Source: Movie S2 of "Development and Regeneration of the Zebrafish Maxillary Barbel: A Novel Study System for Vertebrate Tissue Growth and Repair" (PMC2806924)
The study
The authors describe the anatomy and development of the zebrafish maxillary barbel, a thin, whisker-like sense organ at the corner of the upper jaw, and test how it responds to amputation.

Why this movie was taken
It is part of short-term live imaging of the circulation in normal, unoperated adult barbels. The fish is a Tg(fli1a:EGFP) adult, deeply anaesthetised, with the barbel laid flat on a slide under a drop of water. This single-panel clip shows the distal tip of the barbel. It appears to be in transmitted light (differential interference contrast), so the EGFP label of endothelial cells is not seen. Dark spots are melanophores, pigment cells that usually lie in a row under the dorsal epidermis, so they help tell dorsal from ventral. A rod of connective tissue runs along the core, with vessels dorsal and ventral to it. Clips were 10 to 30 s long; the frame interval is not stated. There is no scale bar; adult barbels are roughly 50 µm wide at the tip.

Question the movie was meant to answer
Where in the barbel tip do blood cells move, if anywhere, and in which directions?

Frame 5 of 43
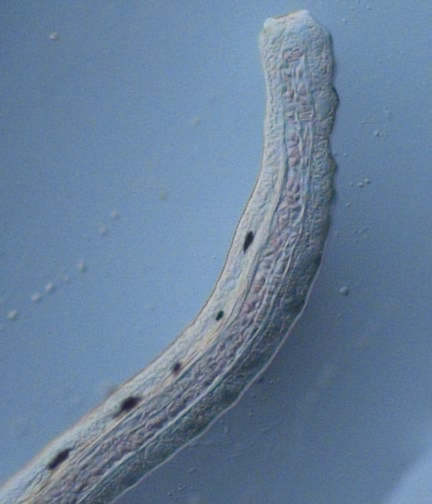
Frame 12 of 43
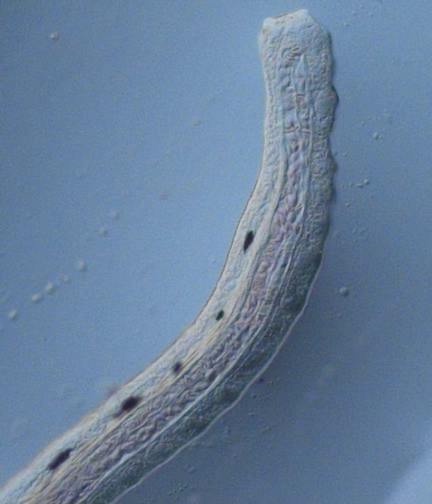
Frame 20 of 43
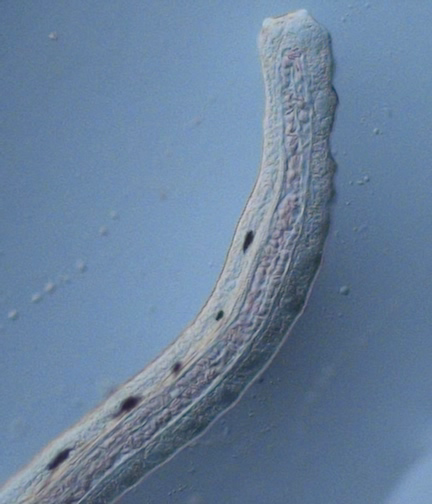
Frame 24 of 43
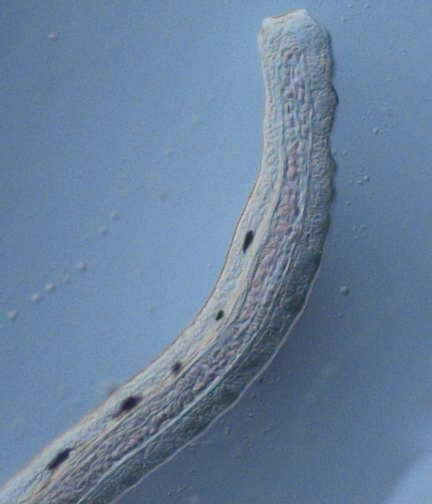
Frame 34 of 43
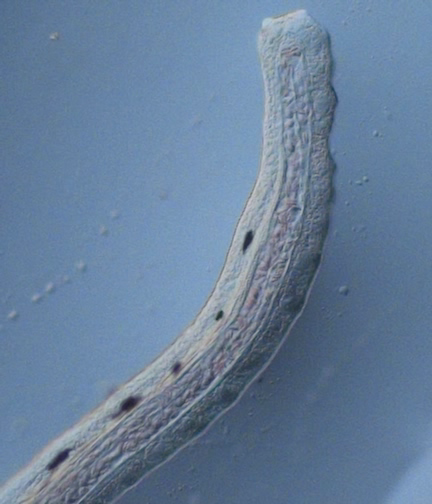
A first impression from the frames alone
The epidermal-side stream appears to run outward at the tip but toward the base at the bend, so the outgoing vessel may cross the vein, or one direction is a sampling error. In the notes' pooled measurements, the epidermal-side file moves toward the blunt end in the tip. At the bend, the epidermal side of the wide vessel moves toward the base and is its faster side. Both hold in one simple pair of channels only if the outgoing vessel changes sides, dives out of the focal plane or lies over the vein between bend and tip. A twisted artery-vein pair in so thin an appendage would be an anatomical point that the background does not describe. The main alternative is aliasing: cells travel farther than their spacing between frames, so a repeating file can seem to run backward. The outward measurement is the weaker one.

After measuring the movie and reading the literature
Returning blood vessel changes sides near whisker tip
In one zebrafish whisker (barbel), blood returning to the head runs beside the central rod near the tip but on the skin side further down, and a fluorescence film of apparently the same whisker shows the wide and narrow vessels trading places at about the same point.

A zebrafish barbel carries a ventral hairpin of blood vessels: one arm takes cells to the tip, the other brings them back. The first reader saw the skin-side stream run outward at the tip but homeward at the bend, and asked whether the vessels cross or sparse frames make one direction false.

Three limits come first. This is one barbel. There is no depth information. The direction of the narrow vessel beside the supposed crossing could not be measured: the test was null, and weak hints point both ways.

What can be measured supports the reader's two directions. I straightened the barbel and measured how far the cell pattern shifts between frames. At the tip the rod-side stream moves 33 px homeward and the skin-side stream 27 px outward. Near s 200 the wide rod-side stream moves 27 px homeward; at s 340-420 the wide skin-side stream moves 45 falling to 38 px homeward. Simple shuffling tests proved unsafe, because static tissue passed them. A stricter test, choosing the displacement in one half of the film and comparing forward with reversed time in the other, was positive in all five vessel windows (P below 0.01) and in none of eight static windows. One long window across the bend was weaker (P 0.10), and two-frame displacement was confirmed only at s 200. The cell pattern is not regular enough to make a false direction.

The anatomy supplies the other half. Movie S4 shows vessel walls in apparently the same barbel, aligned by two pigment spots. Toward the tip the wide vessel lies against the rod at four of four sampled positions; toward the base it lies on the skin side at eight of eight, with the change at s 275-305. Shifted by the 19-21 px offset between films, this is where the two streams in S2 trade widths. In the shaft, movie S3 keeps the skin-side order wherever both vessels resolve (six of six), so no further swap is seen there; Fig 2A agrees.

I conclude that the returning vessel changes sides once near this barbel's tip. A crossing, a gentle winding of overlapping vessels, or a cross-connection at the ringed hole in S4 could each produce it; the cause is untested. The paper reports opposite flow in the two arms but not their order, and eight searches found no description. Crossings are ordinary elsewhere, so this is a modest anatomical point needing confocal stacks of several barbels.

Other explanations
These overlap and are not exclusive.
1. Frame sampling error in one direction (about 8%). For: displacement is 27-45 px per frame and frame timing is unknown. Against: non-periodic texture, held-out reversal test positive in 5 of 5 windows and 0 of 8 controls, independent wall anatomy in S4.
2. Two vessels lying partly one behind the other, whose projected order changes through gentle winding or modest axial twist (about 30% as mechanism; the projected swap stays real). For: Fig 2C has blood vessels spread beneath the rod; no depth data. Against strong whole-barbel twist: melanophores and the dorsal vessel stay dorsal throughout S2 and S4.
3. Cross-connection instead of crossing (about 15%). For: dark oval hole ringed by EGFP at S4 s about 330, and base-ward hints in both lanes at s 230-250. Against: two lumens on both sides of the point.
4. Third channel out of focus (about 8%). For: the epidermal-side channel dims at s 110-175. Against: S4 and the text show two ventral vessels.
5. Drift or static texture (about 4%). For: static tissue passes naive tests. Against: a check controls.

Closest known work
Nearest is the source, PMC2806924 (opened): same vessels, opposite flow in the two arms. What is left as new: that the arms exchange order along the length, and where. PMC12924073 (opened, passages): zebrafish caudal fin rays have one artery flanked by two veins, fli1a:EGFP; different appendage, no side change in the passages. PMC3894163 (opened, barbel passages): barbel overgrowth in another longfin; those passages have no vessel anatomy. PMC10664725 (abstract only, not opened): artery-vein crossings in human retina are routinely counted, so crossings in general are ordinary. Eight searches of open titles and abstracts found no account of artery-vein order in a fish barbel; paywalled anatomy was not searchable.

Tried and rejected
Search within +/-30 px: too narrow for the true displacements. Wide lane maps with shuffled frames agree for the strong signals only. Narrow-vessel direction beside the swap: null or conflicting. S1: base-ward peaks only (-52 px at s 328-344, about -31 to -35 at s 488-504; negative = base there), no outward flow above threshold, so S1 could not confirm both directions. Per-pair peak picking was too noisy. Permutation and sign-flip P values were dropped as main proof because static tissue passed; replaced by the held-out reversal test. Tests needed but impossible here: depth stack, high frame rate, a second barbel tip.

